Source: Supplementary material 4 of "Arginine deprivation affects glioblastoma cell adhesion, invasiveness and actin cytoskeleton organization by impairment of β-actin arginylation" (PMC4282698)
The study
The authors culture human glioblastoma cell lines in medium lacking one amino acid, arginine or lysine, or in complete medium, and examine cell shape, movement, adhesion, invasion and the actin cytoskeleton.

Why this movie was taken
The text cites Supplementary materials II-IV for cells given back the missing amino acid after starvation (arginine to 0.4 mM or lysine to 0.8 mM). The cells are probably U251. The file has no descriptive caption, so it is unsure which amino acid was withheld and returned here, and whether the first frame coincides with its addition. Single panel, greyscale transmitted-light image with no fluorescent marker visible. The printed clock runs from 0 to 72005 s (about 20 h) over 81 frames, so about 15 min per frame if evenly spaced. Printed scale bar 50 µm.

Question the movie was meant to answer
Does the shape or behaviour of the cells change over time after the missing amino acid is returned, and if so how and when?

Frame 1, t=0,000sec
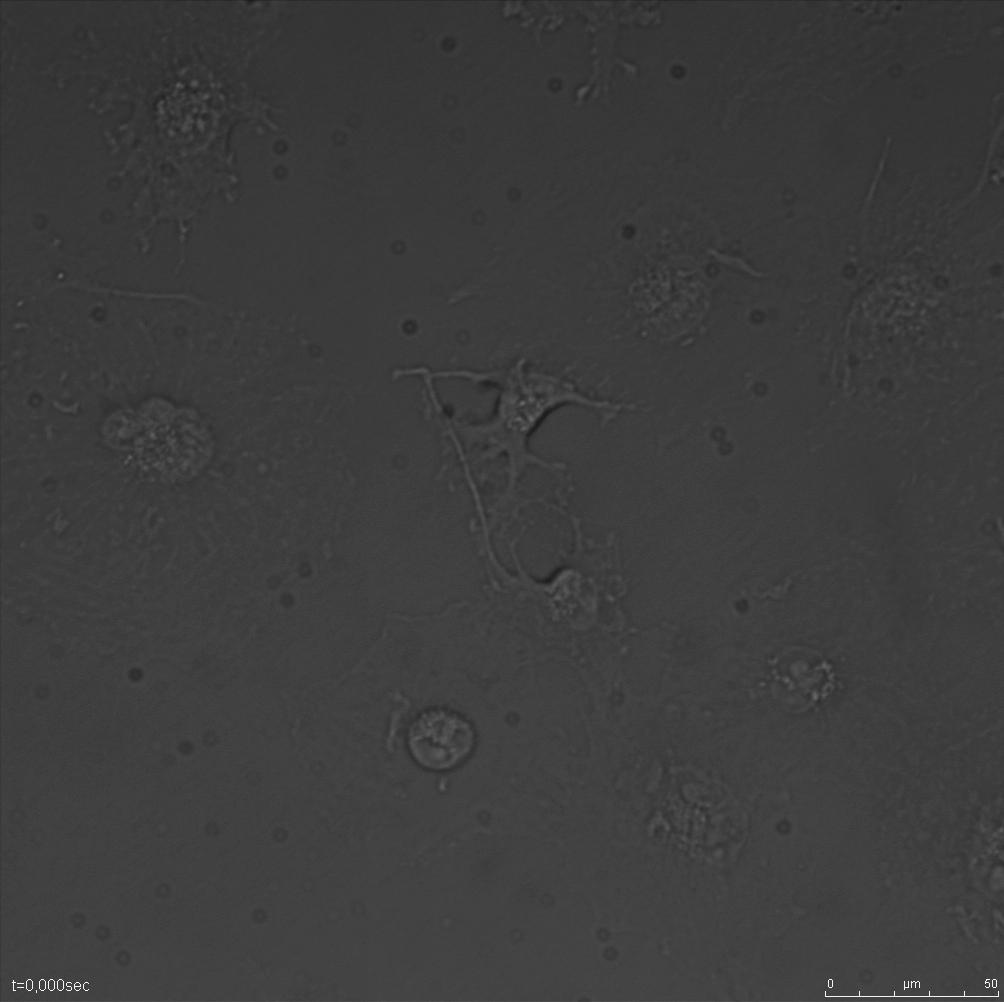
These are human glioblastoma cells, probably U251, sparsely attached to a culture surface. A glioma cell of this kind normally moves by polymerising actin at a broad leading lamella, gripping the substrate through integrin adhesions, and pulling its rear forward with myosin. All of this needs protein synthesis, and arginine and lysine both supply it; arginine also feeds nitric oxide and polyamine production and is used to arginylate proteins, including β-actin, a reaction that free arginine can limit (PMC8745564). Cells sense amino acid supply through mTORC1 and GCN2, so the movie asks whether returning the missing one restores shape and motility.

At the start, the population is mixed and shows no common direction. Most cells seem very flat, with a granular centre holding nucleus, vesicles and organelles, and margins so thin they barely give contrast. A central cell has a small, angular body with concave edges and branched, narrow processes, and a long thin strand, about 65 µm, links its process tips to a smaller neighbour; this suggests retracted or poorly extended lamellae. One cell body is round, about 19 µm across, but a faint, thin margin lies well outside it on both sides. It is therefore probably the contracted centre of a cell that is still spread, although mitosis or damage cannot be excluded from one frame. The perinuclear granules might be autophagic or lysosomal after starvation, but nothing here labels them. A single frame cannot show motility.

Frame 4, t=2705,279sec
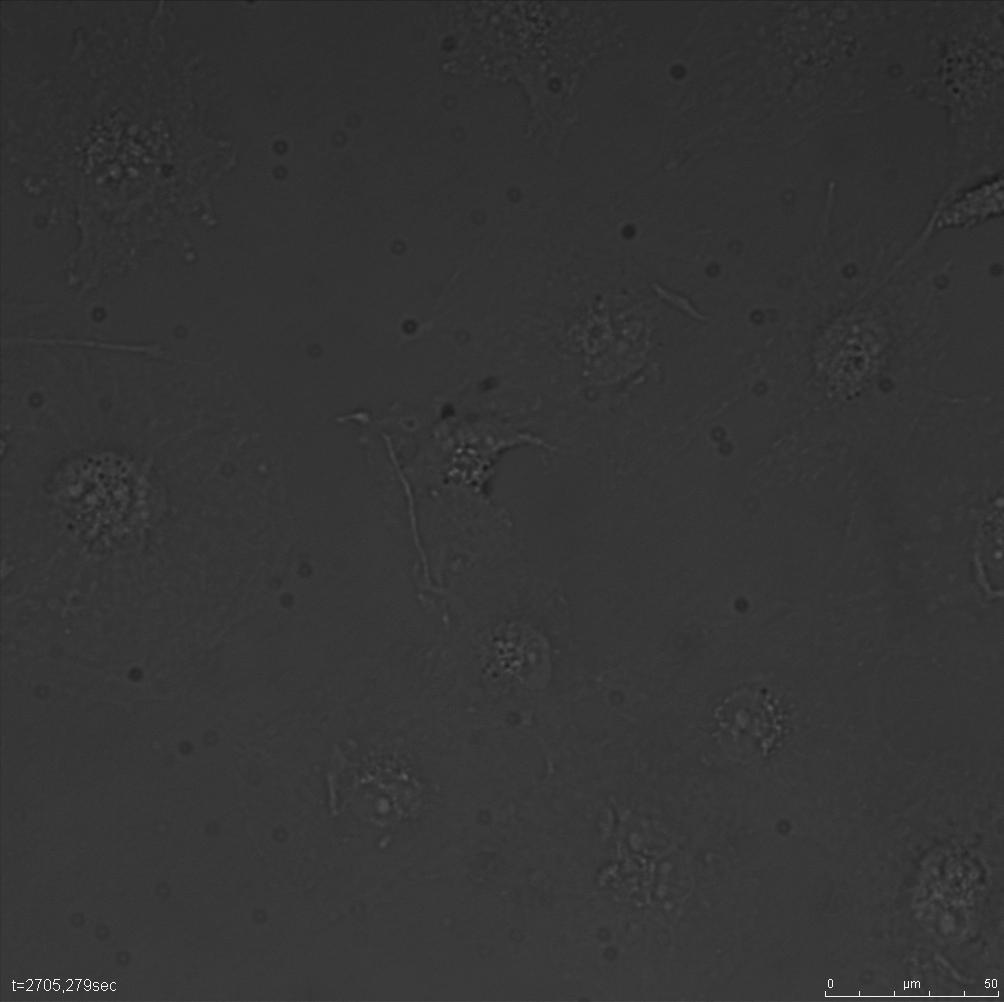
Over these 45 minutes the rounded and branched cells appear to flatten, but little net migration shows. The cells share nearly the same displacement, so it is stage drift, not coordinated crawling.

The round cell body changes mostly in the first 15 minutes: it loses its steep rim and broadens into a low granular centre with one nucleus, probably with a nucleolus. The thin margin around it was already there, so the cell probably relaxes a contracted centre inside an existing lamella rather than spreading afresh; no division is seen. Meanwhile the gaps with curved edges between the central cell and its smaller neighbour give way to a faint granular sheet, suggesting advancing lamella, although the central cell keeps one concave side and process. The long strand persists while its upper junction fades, as a retraction fibre might.

Changes this fast probably reflect existing actin, myosin and integrins being redeployed more than newly made protein. A response to medium exchange is equally possible. Focus also shifted, which exaggerates the apparent flattening and makes the vesicles look darker.

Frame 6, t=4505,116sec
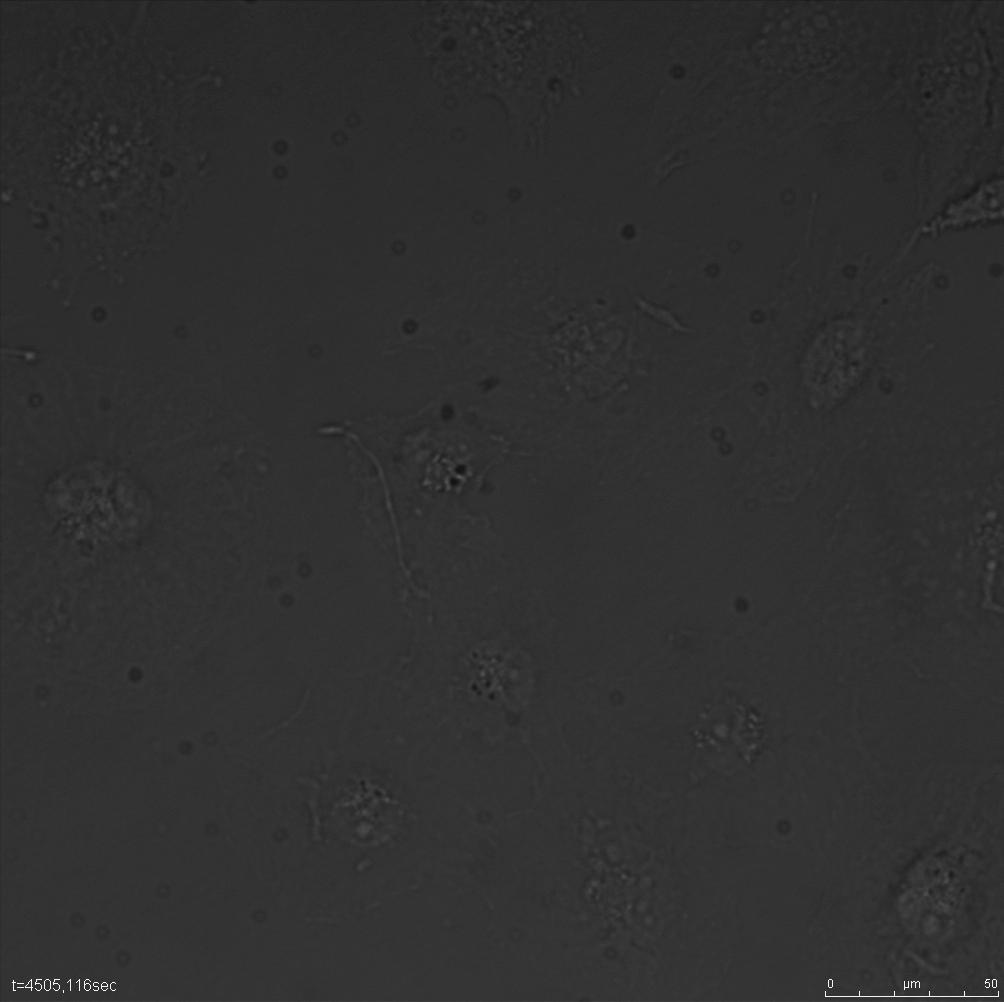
The cells keep spreading, and one process at the left margin now lets go. After a modest retreat in the first 15 minutes, it shortens by roughly 25-30 µm in the second, leaving a stub with a bright knob. Such abrupt recoil probably means its tip adhesion failed under tension, with elastic recoil and myosin contraction pulling it in; its parent cell lies out of view.

The central cell continues to fill out: its concave side and thick branched process give way to a low, rounder body with a faint fringe, as expected if actin-driven lamella advances between old anchor points. A ruffle-like edge beyond a flat upper-right cell also suggests protrusion. Most cells again share one drift, so sustained crawling is not evident.

The long strand persists, now continuous with its upper stub, so the earlier fading was probably a focus effect rather than detachment. The changes fit recovery, but without a starved control the returned amino acid cannot be credited.

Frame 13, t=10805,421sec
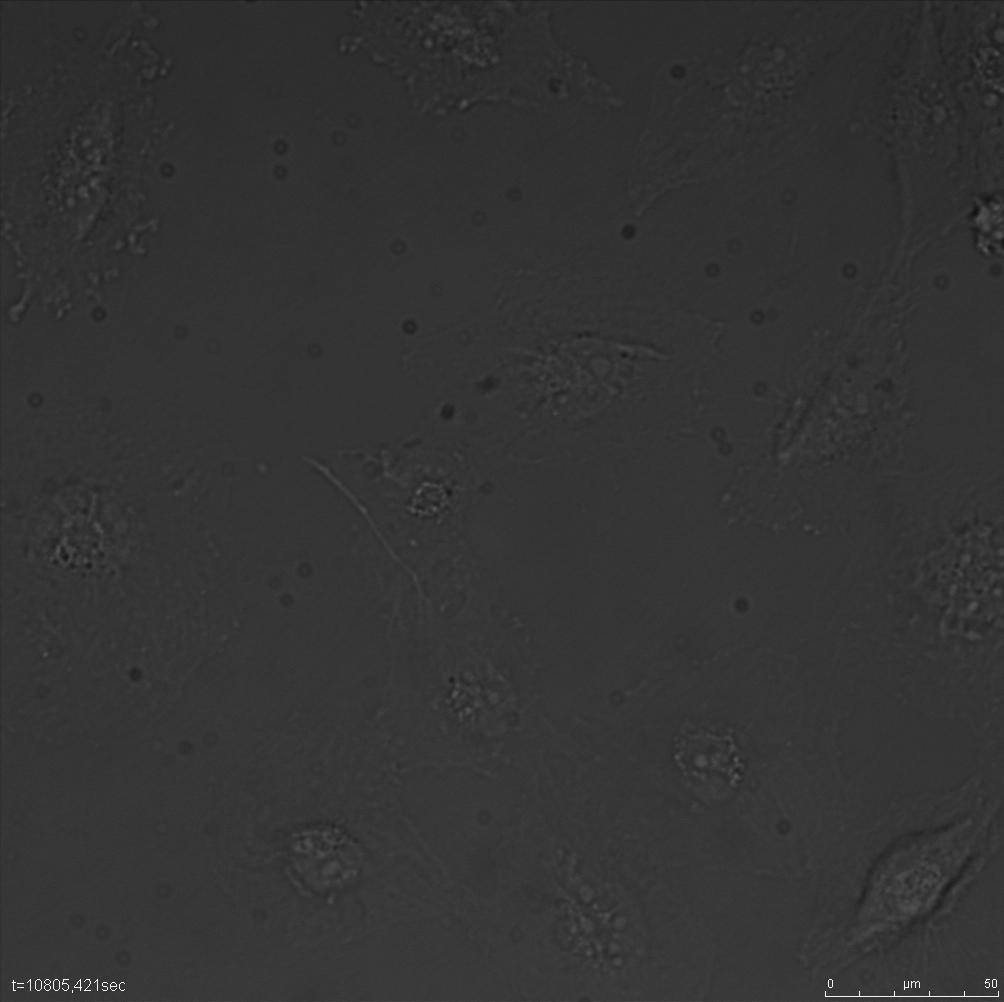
Spreading gives way to polarisation in some cells over this 105 minutes. The lower-right cell stays rounded for the first 45 minutes, then draws out, becoming a spindle with a long tapered process toward the upper right. Its body remains thick, so this probably reflects sideways contraction around two opposing adhesions, with microtubules supporting the extension, rather than more flattening. The cell near the right margin draws into a steep-sided oval over the first hour and flattens again in the last half hour, so such contraction can reverse quickly. The upper-middle cell also elongates, with a ridge along one side, and the top-left and top cells develop knobbly or angular margins, suggesting ruffling or partial retraction.

At the upper-right margin, the thick tapered process becomes knobbly, then withdraws into a clump within the last 15 minutes, probably after its tip adhesion failed.

The long strand loses its bend and becomes straight, consistent with tension. Most cells still share one drift; differences of about 10 µm indicate reshaping or slow individual movement, not directed migration. This timescale would allow new protein synthesis, but nothing here shows it.

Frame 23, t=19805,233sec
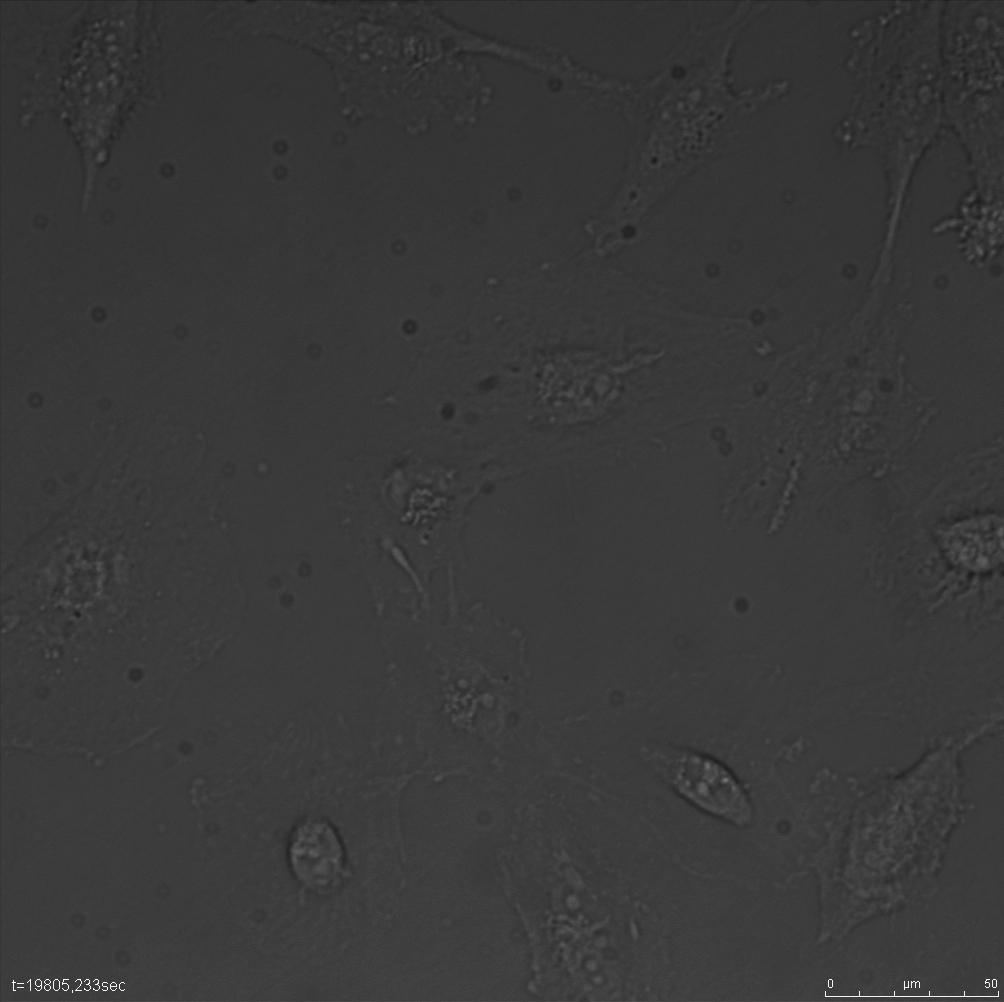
Several cells now become polarised and contractile, and at least one truly changes place. The top-left cell's body shifts about 27 µm toward the top edge while the upper-middle cell's hardly moves. It goes through a full motility cycle: its margin draws out into a long tapered tail, which is lost within 15 minutes about 90 minutes into the interval as the body jumps about 10 µm; the rear then spreads as a broad knobbly edge and narrows to a second tail. This suggests protrusion coupled to myosin-driven rear retraction. The top cell extends a long process toward the upper-right cell, which thickens and becomes multipolar.

The lower-right spindle was transient: it progressively flattens into a broad body with ruffled margins, keeping a tapered process toward the upper right. Other cells do the opposite. The far-right cell compacts fairly abruptly after about an hour, with radial ridges or fibres around it, while the two lower cells acquire compact oval centres within faint skirts. These probably reflect local contraction; no division shows.

The long strand shortens progressively from its upper end to about 25 µm, consistent with lost anchorage and resorption. Recovery remains plausible, but ordinary motility cycles could produce this mixture.

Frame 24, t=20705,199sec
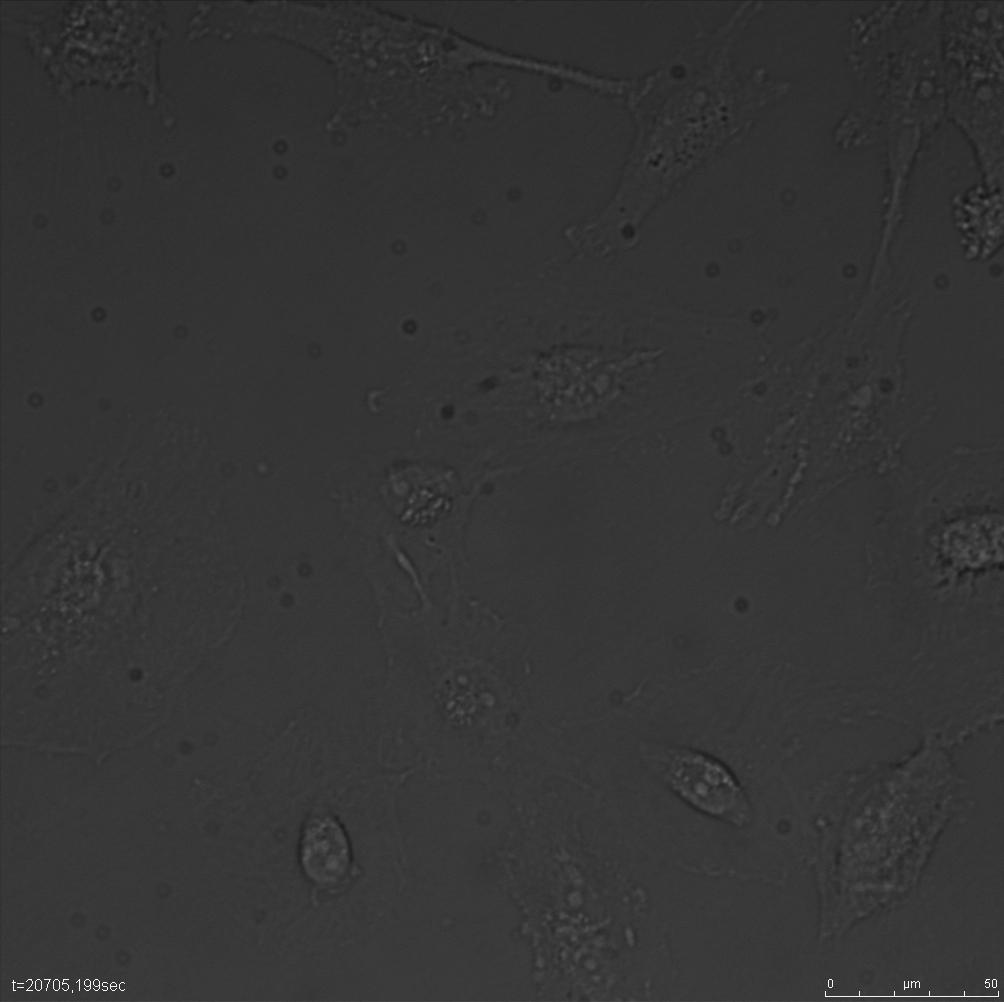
The top-left cell completes a rear retraction, supporting the earlier reading that it was polarised and moving. Its trailing tail, which reached about 30 µm beyond the present rear edge, is gone, and its body has shifted further toward the top edge and broadened, with a spiky rear margin. Such quick release probably means that rear adhesions failed under myosin tension; the spikes may be retraction fibres or membrane still held at small anchor points.

Elsewhere, remodelling stays local. The lower-right cell loses its ruffled left margin, and its tapered process becomes thin and beaded, suggesting partial withdrawal. The upper-right cell also loses definition in its right branch while its lower-left foot advances a few micrometres, and the right-middle cell forms several parallel ridges where one stood out before, probably folded or retracting lamella. The two lower oval centres and the short strand remnant persist. Adhesion and contractility are active, but unsynchronised changes do not isolate an effect of the returned amino acid.

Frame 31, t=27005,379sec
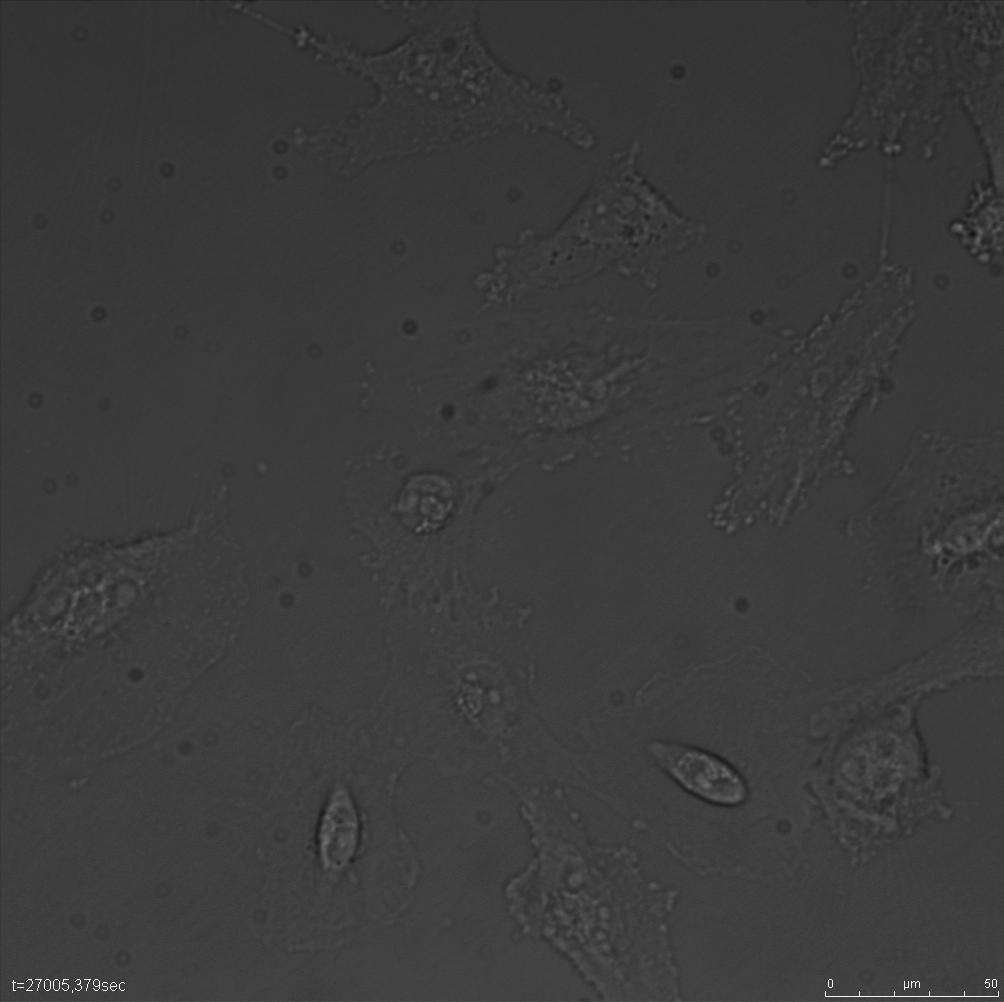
The cells are now losing attachments to one another and moving apart, so at least two truly change place. The top cell's long process stays joined to the upper-right cell for 15 minutes, then within the next 15 snaps back to a bright knob, as a tensed adhesion would on failing. The upper-right cell then draws in its upward process and shifts about 30 µm toward the centre while the central cells hardly move. The top-left cell, already polarised, crawls out past the top edge.

Further right, the thick tapered process thins to a thread linking two cells, probably a retraction fibre. The lower-right cell pulls in its lower end and compacts fairly abruptly in the last half hour, and the left cell contracts into a thicker, elongated body. The strand remnant disappears, consistent with resorption.

The two lower oval centres keep their skirts and sharpen into spindles without dividing. Motility is clearer than in the first hours, which fits recovery but does not prove it.

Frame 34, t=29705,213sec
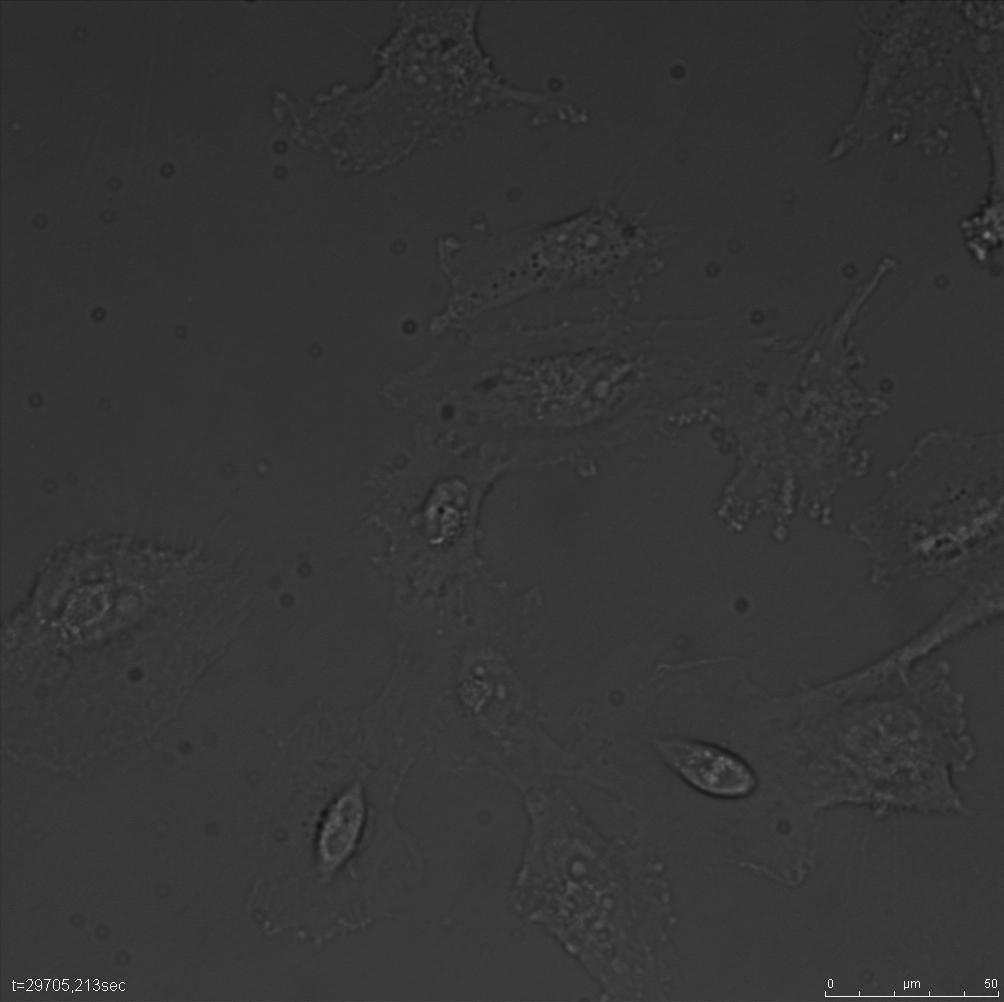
The cells alternate between retraction and renewed spreading, and one keeps crawling. The cell with dark vesicles above the central cell draws in its upward peak, narrows, then pulls in a short right-hand process and broadens again. Its nucleus and opposite margin move roughly 15 µm toward the left while the central cell barely shifts. This suggests protrusion followed by myosin-driven rear release.

The lower-right cell gradually reverses its recent compaction: its body thins and lobed lamella fills the concave right side, probably through actin-driven protrusion between anchors, while its lower end draws up. The band above it now looks distinct, so it may belong to an out-of-view neighbour rather than being this cell's own process, as I wrote earlier.

The top cell loses its knobbed process; the thread between the two right-hand cells also goes, and within the last 15 minutes the lower one narrows above into a tail about 28 µm long. The two spindles persist without dividing. Motility continues, but unsynchronised.

